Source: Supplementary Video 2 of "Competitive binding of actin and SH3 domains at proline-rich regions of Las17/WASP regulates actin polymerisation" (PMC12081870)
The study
The authors use purified proteins and budding yeast to ask how the proline-rich region of Las17, which works in endocytosis, interacts with actin monomers and with SH3 domains of its partner Sla1.

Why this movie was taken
It is one of three matched test-tube assays (actin alone; actin with Las17; actin with Las17 and the Arp2/3 complex). This one is actin with Las17 and no Arp2/3. There are no cells. Rabbit muscle actin (0.5 µM), mixed with Alexa488-labelled actin at 4:1, is combined with a purified Las17 fragment in polymerisation buffer with methylcellulose, run into a coated glass chamber and filmed by TIRF microscopy, so only fluorescence close to the coverslip is seen. White signal is labelled actin; Las17 is not labelled. Single panel, scale bar 20 µm. The paper gives a 30 s time-lapse interval; no clock is printed and the file repeats many frames, so exact times are unsure.

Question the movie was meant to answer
How does actin assemble over time when Las17 is present without Arp2/3, in number, length, shape and growth of any structures?

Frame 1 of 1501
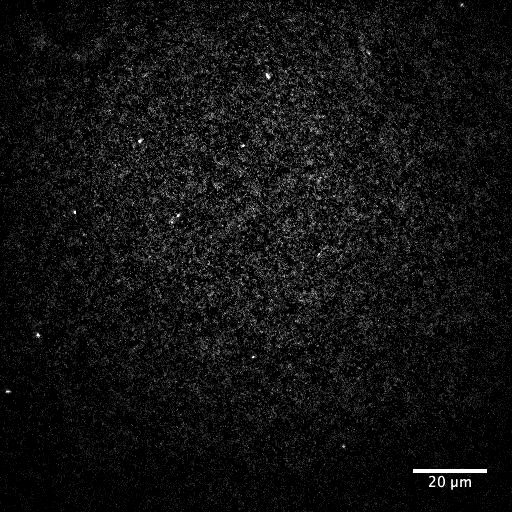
Actin monomers here have just been put into conditions that favour polymerisation, and nearly all of the actin is still unassembled. Rabbit muscle actin at 0.5 µM is known to sit above the critical concentration of the fast-growing barbed end (about 0.1 µM), so existing filaments can elongate. Starting a new one is the hard step, because actin dimers and trimers fall apart faster than they grow. In yeast endocytosis, Las17 is best known for activating Arp2/3, which nucleates branches from the sides of existing filaments. With Arp2/3 left out, the assay asks whether the Las17 fragment, whose proline-rich region can bind actin, promotes assembly itself, perhaps by holding monomers together as a seed. Methylcellulose keeps any filaments close to the coverslip, where TIRF can detect them.

At this moment the labelled actin gives mainly a diffuse, grainy haze, as expected from freely diffusing monomers plus camera noise. About ten compact spots stand out, roughly 1 µm or less across, and a couple are slightly elongated. These could be newly nucleated short filaments, actin–Las17 clusters, or aggregates stuck to the glass; Las17 is unlabelled, so its presence in them cannot be judged. Elongation from these spots would identify them as seeds. No extended filaments or branches are visible yet.

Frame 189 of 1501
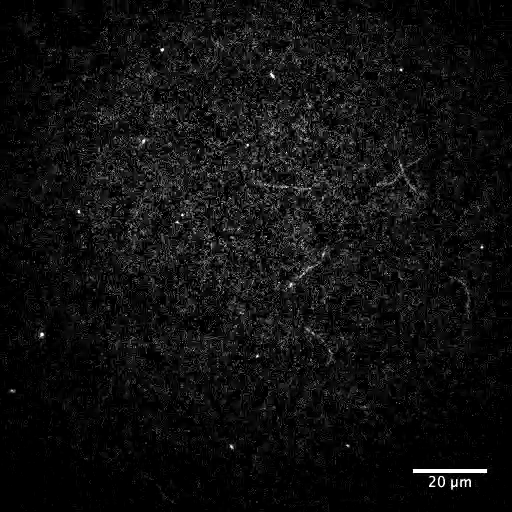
Actin has passed the nucleation barrier at a few sites and is now elongating. About six thin filaments have appeared, most roughly 10–15 µm long. The two clearest lengthen mainly from one end while the other stays nearly fixed, which fits monomers adding at the barbed end, though polarity is not labelled. Three of the filaments, including one arm of the X, trace back to faint streaks of only a few micrometres that were already present in the first frames, so these probably grew from early seeds.

Most compact spots stay in place without elongating, and a few more have settled. This weakens the idea that they are active seeds; they look more like inert aggregates or stalled clusters.

Two filaments now cross as an X, but they were separate segments before they overlapped, so this is not a branch, as expected without Arp2/3. The filaments are few, faint and gently curved, suggesting single filaments or very thin bundles. Whether Las17 promoted their nucleation needs the actin-alone movie.

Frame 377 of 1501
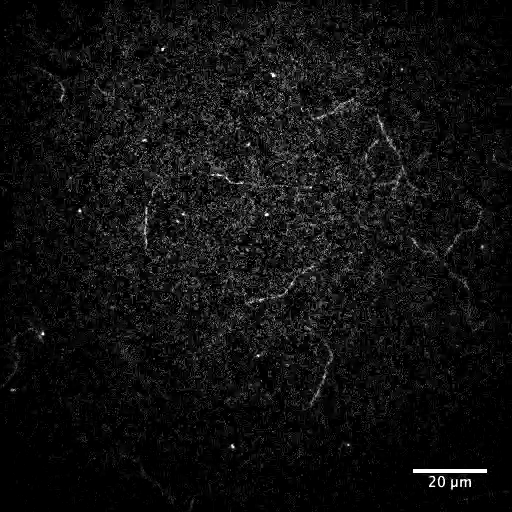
Elongation now dominates, with slower addition of new filaments alongside it. The filaments that can be followed each added about 11–14 µm, mostly at one end. That is several thousand subunits apiece, and the similar gains suggest all draw on the same monomer pool at a similar rate, as expected for free barbed ends. New filaments appeared partway through, including one that grew to about 17 µm, bringing the total to roughly fifteen. Some may have been nucleated at the glass, while others may have formed in solution and landed, so arrivals do not by themselves measure nucleation.

Most spots still do not elongate. A curved filament now runs from one near the field edge, so that spot may be a seed or may have captured a passing filament.

As filaments lengthen, they bend easily: one member of the X curled into a loop. Another pair now meets in a Y-like junction, but they began apart and grew into contact, so this is not branching. The central filament's newly grown part is brighter than its older part, perhaps because the older actin has bleached or lies farther from the glass.

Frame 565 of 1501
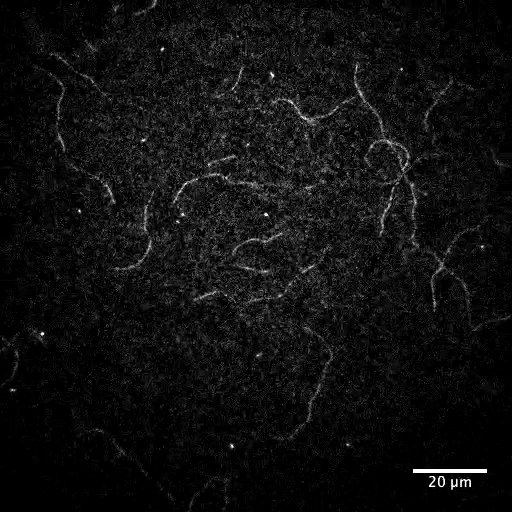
Actin is still elongating at a steady pace. The central, upper, left-central and lower filaments each added roughly 11–15 µm, almost all at one end, matching the previous interval of the same frame length. The growing ends therefore show no sign yet of running short of monomer, although there are now about twenty filaments or slightly more.

Not every newcomer was nucleated at the glass. Above the central filament, a 7 µm filament showed first as a blurred patch and then sharpened into a line within about ten frames, when established tips advance less than 1 µm. It probably formed in solution, wavered above the surface and then settled into the TIRF layer.

The Y-like contact is now an X, because one filament grew past its neighbour, confirming a crossing. At the upper left, a separate short filament now nearly lines up end to end with a longer one, so they may have annealed or merely overlapped. Filaments remain thin, flexible and unbranched, and most spots still do not elongate.

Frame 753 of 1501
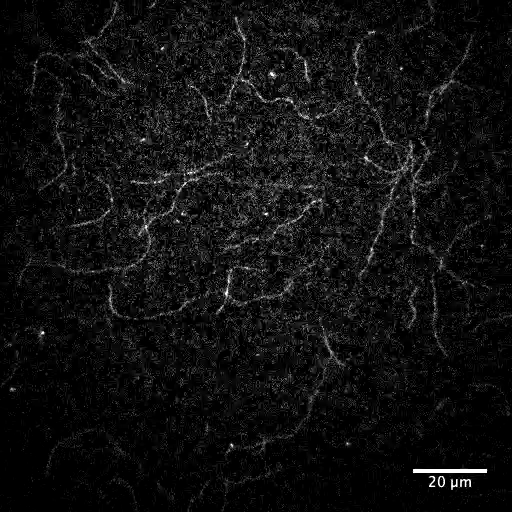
Actin is still elongating at an undiminished rate. The central, lower-X-arm, upper and lower filaments each gained roughly 11–14 µm, the same as in earlier intervals, so free monomer is probably still well above the barbed-end critical concentration. Most growth remains one-ended, and older segments are fainter than new ones.

The population has risen to roughly thirty, through new arrivals spread across the field. Few arise at the bright spots, so these still look inert.

Growing tips now start to run into other filaments. Left of centre, a short newcomer with a dim tail and the tip of a longer filament have come nearly into one curve. The space between tail and tip, about 9 µm at first, shrank steadily as the longer filament's tip advanced at its usual rate, so ordinary elongation explains the apparent joining and annealing is not shown.

Crossings are multiplying into a loose mesh. The brightest junction, below the centre, formed when one filament grew across another, so overlap explains it better than branching. No star-like or tightly bundled arrays have formed.

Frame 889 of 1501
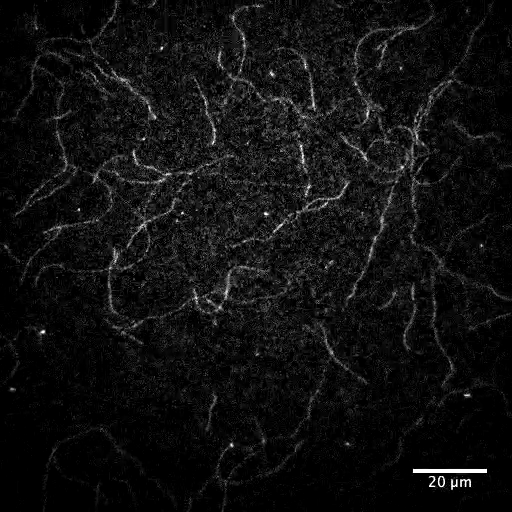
Actin is still elongating at close to its earlier rate, so barbed ends have probably not exhausted their monomer. The central, lower and lower-X-arm filaments each gained about 7–9 µm, close to what this shorter interval predicts, though a slight slowing cannot be excluded.

Some filaments now run side by side as the mesh fills, with roughly thirty-five to forty in view. Two newcomers near the central filament appeared too quickly to be tip growth, so they probably settled from solution. One, about 8 µm long, lies above it and lengthens at its upper end while its lower end stops just short of the central filament. The other landed directly on the central filament, and its tip then grew along it, wrapping loosely around its neighbour. At upper right, neighbours also run close together. Methylcellulose crowding can cause such pairing, and cross-linking by unlabelled Las17 remains possible.

Left of centre, a new arm emerged gradually from an overlapped stretch. It resembles a branch but is more likely a tip leaving the filament it had grown along. Below centre, another filament's growing end curled into a hook, consistent with a flexible, loosely held filament. Most bright spots remain inert.

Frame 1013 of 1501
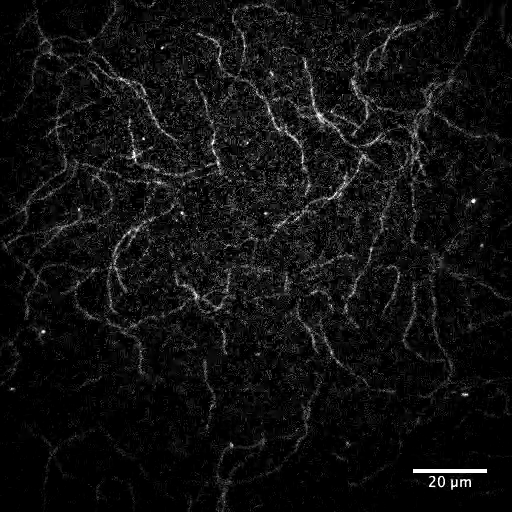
Actin is still elongating at about its earlier rate, so monomer supply does not yet clearly limit growth. Several tips that can be followed gained roughly 7–9 µm, as this slightly shorter interval predicts, and perhaps forty-five filaments are now in view.

Increasingly, growing tips meet other filaments. Above the central filament, a short segment landed in the gap between two older filaments. Its upper end then grew toward one of them while the upper tip of the other grew toward the segment, until the three pieces formed an almost continuous contour of about 50 µm. Both gaps closed at the ordinary tip rate, and a small sideways offset remains at the lower joint, so the ends appear to overlap there rather than to have annealed.

The central filament and its neighbour stay intertwined along a longer stretch as the neighbour's tip advances. Left of centre, another growing tip ran beside a curved neighbour and then diverged from it. Crowding by methylcellulose could favour such pairing, while Las17 cross-linking remains untested here. Pairs still separate at their ends, and no thick bundles or clear branches form. A new bright spot landed at the right and has stayed inert.

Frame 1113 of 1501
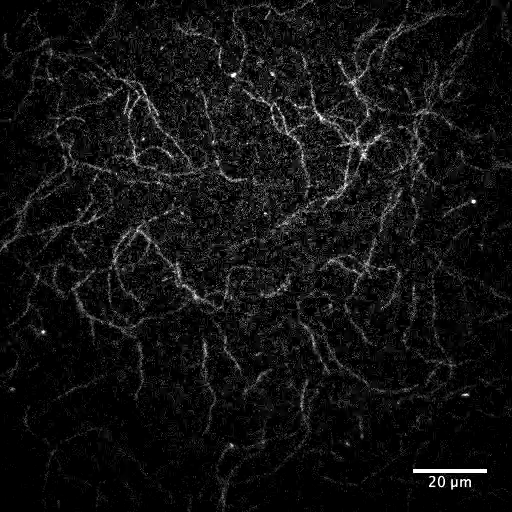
Actin is still elongating at its earlier rate: several traceable tips gained about 6–8 µm, as this shorter interval predicts, so monomer still does not clearly limit growth. With perhaps fifty or more filaments in view, growing tips now often meet and pass one another, and this shapes the mesh.

Above the central filament, the upper tip of the lower piece in the 50 µm contour kept growing past the end it had met, so two ends now lie side by side; they overlapped and did not anneal. Left of centre, two tips grew toward each other from opposite sides and closed a gap of about 8 µm at the ordinary rate, forming one line. Near the central filament, the tip of its paired strand left the pair as it grew and reached a bright, star-like junction, which formed by filaments converging rather than by branching from one point.

A filament now extends from the right-hand spot that had been inert. It was first seen as a stub of about 3 µm and lengthened to about 9 µm at its free end, at the usual tip rate. The spot may therefore be a late seed, or may have captured a pointed end.

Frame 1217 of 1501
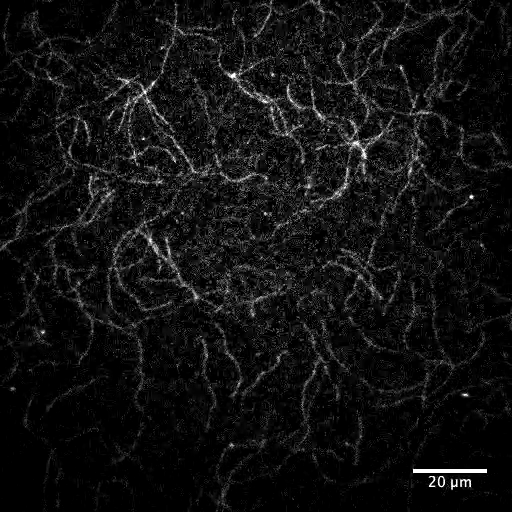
Actin is still elongating, and filament contacts keep rearranging around that growth. Several traceable tips, mostly in the lower half, gained about 6–7 µm, close to earlier rates, so monomer is not clearly limiting, though a slight slowing could be hidden.

The filament at the right-hand spot lengthened by roughly 7 µm at its free end while its other end stayed attached. That is the normal tip rate, so the free end behaves as a barbed end. This strengthens the case that the spot is a seed or holds the pointed end, but does not show that it contains Las17.

At upper left, a strand of about 25–30 µm appeared far too fast for tip growth and joined the converging filaments there, so it probably settled or swung in. Left of centre, the two tips that met have grown past each other. One continued steadily and now stands free, leaving a Y that is an emerging tip and not a branch. The star-like junction has gained two arms, each growing outward by about 6 µm, so the node is partly made of tips that grew in on one side and emerged on the other. Such loose, passing contacts are consistent with methylcellulose crowding; weak Las17 cross-linking is not excluded.

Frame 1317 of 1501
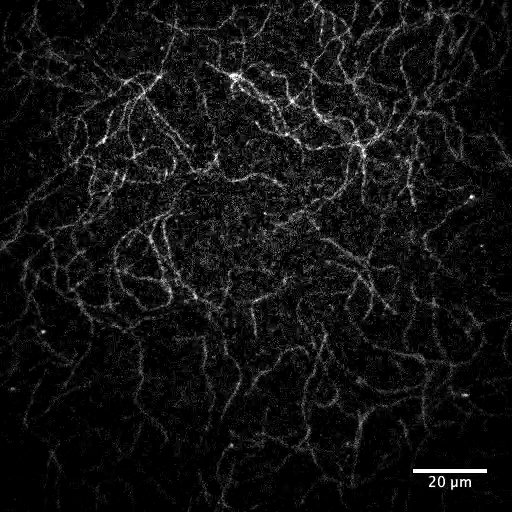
Actin is still elongating, and much of the mesh's rearrangement follows directly from growing tips. Several tips gained about 4–8 µm, so free monomer probably still exceeds the barbed-end critical concentration, though overlaps could hide slowing. The free arm of the Y left of centre advanced steadily by about 6 µm, and its neighbour moved apart from it, supporting a growing end of a separate filament rather than a branch. In the lower half, one tip curled into a hook as it lengthened.

The spot-attached filament at right stayed anchored while its free end gained about 7 µm at the usual rate and reached an older crossing, giving a contour of roughly 25 µm. A second, short stub has now appeared on the opposite side of the same spot, so the spot can hold or seed more than one filament.

Above centre, an arm of the star-like junction kept growing outward until it met a bright multi-strand bundle, linking the two. Another arm grew downward from the same junction at a similar rate. The bundle has become denser and broader. Methylcellulose crowding can explain loose bundling; a Las17 contribution remains untested here.

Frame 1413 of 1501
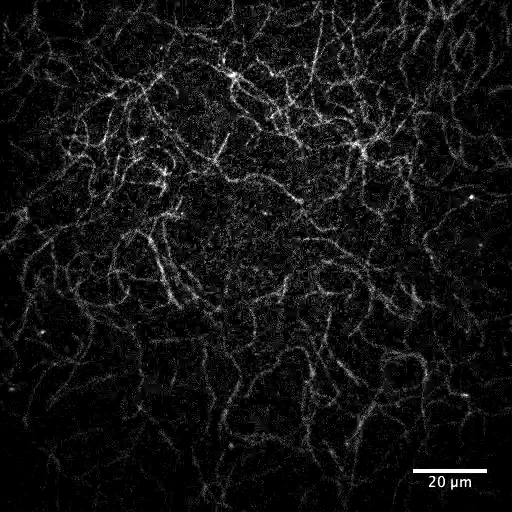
Actin is still elongating at an unexhausted rate: the central filament's tip advanced steadily by about 6–7 µm, as expected for this interval, until it reached a neighbouring strand. Where this filament bends and meets the crossing pair, partway along its length, a straight spur lengthened gradually by about 6 µm, making a Y-like junction. The spur grows at the normal tip rate, so it is probably the growing tip of a filament that approached along the crossing pair, since without Arp2/3 a side branch is unlikely.

The dense bundle above centre is loosening as its strands spread apart. A short stub at its bright node lengthened steadily by about 6 µm and passed beside the oppositely growing tip of a loose strand, so these are separate filaments. The link to the star-like junction persists. Left of centre, overlapping tips have gathered into a small knot, while a nearby loop has opened. Such changing contacts fit methylcellulose crowding better than firm cross-linking, though weak Las17 contacts remain possible.

The filament at the right-hand spot stays anchored, and the second filament on the opposite side of the spot grew by about 7 µm. Two filaments lengthening away from one point suggest that the spot is a small cluster of seeds, or holds pointed ends.

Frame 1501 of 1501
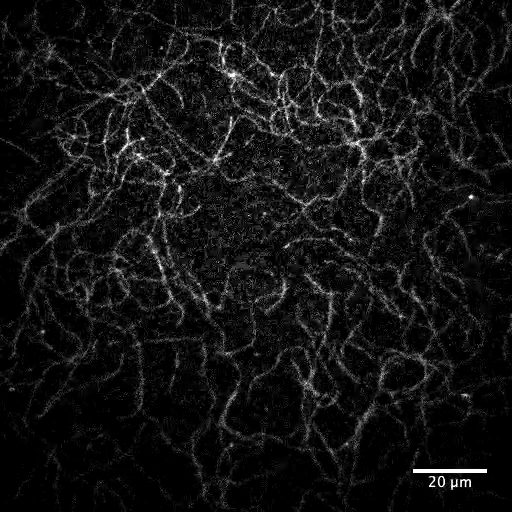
Actin is still elongating as the movie ends: an arm emerging left of centre beside the knot grew steadily by about 6–7 µm, close to earlier rates, so monomer shows no clear sign of running out. The knot itself sends a tip downward, so it is at least partly a growing tip crossing its neighbours. The spur at the central filament's bend lengthened by roughly 4–5 µm and met the tip of a strand above, and its end then stood out beside that strand, supporting a separate growing filament over a side branch. A second short tip emerges from the same node. The central filament itself stays continuous.

The bundle above centre has opened further into loops, while strands still converge at the star-like junction. Both filaments at the right-hand spot remain in place, although the second has dimmed next to the spot, and a new strand about 12 µm long landed beside the first within the last few frames.

Without Arp2/3, actin has built a dense, flexible mesh of long filaments with loose, changing contacts and no convincing branches. Whether Las17 raised filament number or promoted bundling requires the actin-alone movie.

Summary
Purified actin assembles in two steps: a few monomers form an unstable seed, then the seed elongates, mainly at its barbed end. At frame 1 nearly all the actin was unassembled, with about ten compact spots and a few very faint streaks. By frame 189 about six thin filaments, mostly 10–15 µm long, were growing mainly from one end. The number in view rose to about fifteen by frame 377, twenty or more by frame 565, forty-five by frame 1013 and more than fifty by frame 1113. Some arrived too suddenly to be tip growth, so they probably formed in solution and settled. Traceable tips kept a nearly constant rate, roughly 11–15 µm per 188 frames, so monomer probably stayed above the barbed-end critical concentration. From about frame 889, growing tips increasingly met, ran beside and passed one another, and by frame 1501 they formed a dense, flexible mesh. Apparent branches and joins that could be followed were tips crossing or overlapping. Frame numbers stand in for time because the real interval is uncertain.

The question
Largely, for shape and growth. With Las17 and no Arp2/3, actin forms long, flexible, apparently unbranched filaments that elongate steadily, mostly from one end, while their number rises. Frames 189–565 show this best, because single filaments can still be traced; late number and length are uncertain because filaments overlap and leave the field. In the matched actin-alone movie, only about seven filaments are visible by the same frame number 565 and about thirty by 1015. The total traced filament length late in that movie is two to three times smaller, and filaments lengthen by only about 3–6 µm per 188 frames. This fits earlier work in which the Las17 polyproline region promoted nucleation and elongation without Arp2/3 (PMC5026357). It is one field per condition, and a difference in the real frame interval could produce part of the gap, so it is support and not proof. With Arp2/3 added, short side branches appear early and build dense clusters, which are not seen here.

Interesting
1. Tips grew at a nearly steady rate while filament number rose several-fold. Polymer may still hold only a small share of the monomer, or the chamber volume may replenish the surface. I am fairly confident of the steadiness, because several late tips still advanced at the early rate. Tracking individual tips with known times and measuring bulk polymer, with and without Las17, would test this.

2. Filaments converged at bright nodes, including a star-like junction seen from frame 1113 to the end. Several arms of these nodes were tips that grew in and out at the normal rate, so passing tips explain part of the pattern. Methylcellulose crowding may hold the strands together; it bundles actin above about 0.2% (PMC2443286), and the concentration here is not given. Paired and crossing strands also form in the actin-alone movie, so Las17 is not required for them, though weak Las17 cross-linking is not excluded. Labelled Las17 and varied methylcellulose would separate these.

3. One spot at the right landed before frame 943, and a filament grew from it from about frame 1021. A second grew from its opposite side from about frame 1306, both at the usual tip rate, while most spots stayed inert. It may be a small cluster of seeds, a pointed-end anchor or a sticky aggregate. The growth away from it is clear, but its identity is a guess. Similar inert spots occur without Las17, so spots alone do not mark Las17. Two-colour TIRF of Las17 and actin, with a barbed-end marker, could test it.

